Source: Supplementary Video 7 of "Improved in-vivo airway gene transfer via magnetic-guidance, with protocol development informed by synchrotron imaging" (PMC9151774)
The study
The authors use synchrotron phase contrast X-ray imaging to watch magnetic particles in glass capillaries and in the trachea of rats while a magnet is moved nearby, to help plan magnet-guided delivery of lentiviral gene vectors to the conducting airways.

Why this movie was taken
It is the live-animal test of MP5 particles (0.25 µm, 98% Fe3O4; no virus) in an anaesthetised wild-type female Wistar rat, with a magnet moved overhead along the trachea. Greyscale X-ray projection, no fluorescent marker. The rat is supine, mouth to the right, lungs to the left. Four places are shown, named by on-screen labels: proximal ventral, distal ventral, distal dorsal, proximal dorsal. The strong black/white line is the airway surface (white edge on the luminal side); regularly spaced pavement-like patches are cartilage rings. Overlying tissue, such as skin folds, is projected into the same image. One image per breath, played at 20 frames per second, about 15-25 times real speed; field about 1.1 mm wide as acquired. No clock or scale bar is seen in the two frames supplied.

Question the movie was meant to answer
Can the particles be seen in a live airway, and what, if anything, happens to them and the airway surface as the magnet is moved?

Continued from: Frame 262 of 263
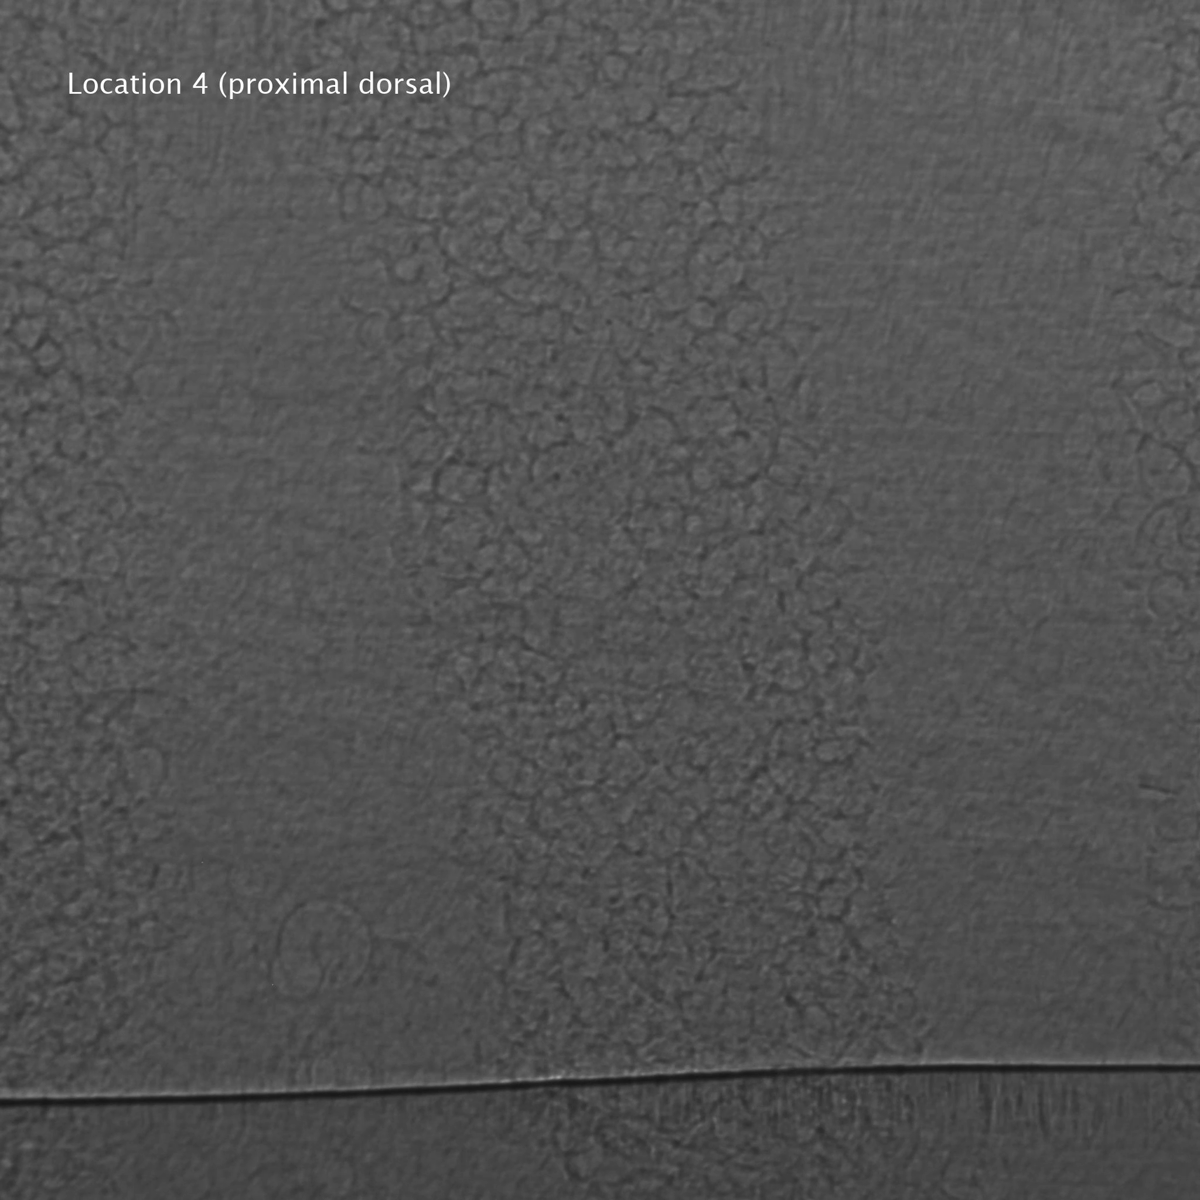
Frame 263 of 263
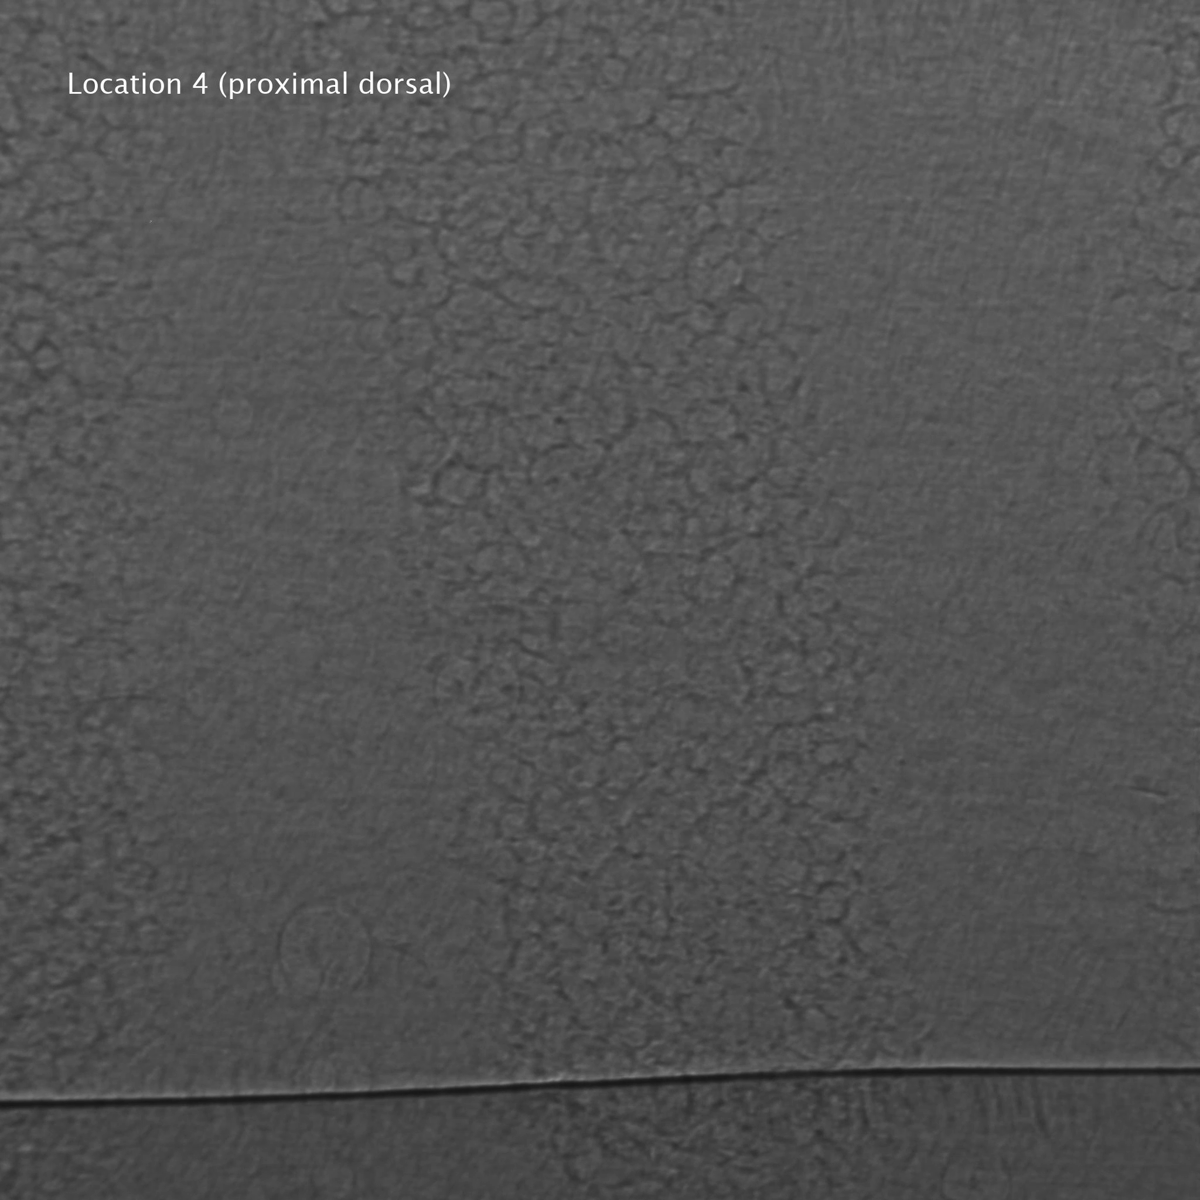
The strings stay close to upright through this last breath, now tipping slightly lungward, and the surface over them stays raised. It lies only about 2-3 µm further from the lumen, within ordinary breath-to-breath wander, and the cartilage moves little. The strings look softer here, as on other blurred breaths, so their fainter outline does not mean they have dispersed. A slight lungward tip after the mouthward lean fits a magnet moving back across the trachea, but one breath cannot establish a trend, and the movie ends before this swing is complete.

The living trachea therefore ends with particle strings still present on its dorsal surface and still aligned by the field. Its walls show breathing-related drift, and the liquid surface above the strings is lifted when they stand. The surface remains smooth, with no string piercing it and no large clump.

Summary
The rat trachea combines stiff cartilage rings with softer gaps and a flexible dorsal wall. The lining's cilia are not resolved. At about one second per breath, the 263 frames span roughly 3-5.5 minutes, excluding any unrecorded pauses.

MP5 particles appear at all four sites as fine strings that change their lean together. At the proximal ventral site they lie near mid-airway and swing from about 55° lungward to 65° mouthward and back (frames 1-62). At the distal site, again near mid-airway, they swing from about 32° lungward to 20-40° mouthward and back, once in the ventral view (frames 69-126) and again in the dorsal view (frames 130-180). At the proximal dorsal site they form a fringe just under the airway surface (frames 190-263): they stand up, fall lungward, stand, fall mouthward, and stand again.

The ventral and distal dorsal surfaces stay smooth and drift only about 5-10 µm. The proximal dorsal surface rises 10-20 µm whenever the strings beneath it stand upright. Large shared shifts of cartilage and overlying tissue between sites are repositioning.

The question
Yes, the particles can be seen in a live airway, as strings though not singly. They are faint, and clearest as motion. Each site shows a smooth, reversible turn while neighbouring chondrocytes barely move, and control areas in the same gaps show no turn. In the companion capillary movie, MP5 strings lean toward the side to which the magnet moves, so these turns probably follow the magnet as it is carried along the trachea. Its position is not shown in the frames, so that timing is inferred.

The strings are re-aimed more than transported. A dark clot among the distal strings moves about 0.1 mm mouthward and partly back with the swing (frames 87-113), but no population is swept out of view. The airway surface responds only where strings lie just beneath it. Uptake, coverage and gene transfer are not tested.

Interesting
First, the surface of the proximal dorsal airway rises with upright strings and falls when they topple either way (frames 196-263). Strings taller than the liquid is deep probably lift its surface. I am confident of the coupling and fairly confident of the cause, because deeper tissue hardly moves and a companion sequence from a killed rat shows similar coupling without breathing or muscle activity. Recording magnet position and liquid depth, with a particle-free control, would test it.

Second, the cartilage pattern looks finer and more crowded near the ventral surface than on the side wall (frames 1, 100). Overlapping chondrocytes where the beam grazes the ring probably explain this; real regional differences in cell size are possible. Confidence is moderate. Tomography and histology of the same ring would test it.

Third, round bodies about 50-150 µm across recur over distal inter-ring tissue and do not turn or travel with the strings. A similar outline in the companion two-magnet movie is described as an air bubble, and there it shifts and changes shape. Here the bodies stay put, so bubbles trapped on or in overlying tissue and fat cells both remain possible; confidence is low. Petroleum jelly is used on the skin in such imaging (PMC6927518) and might trap bubbles. Imaging from several angles, then lipid staining, would locate and identify them.

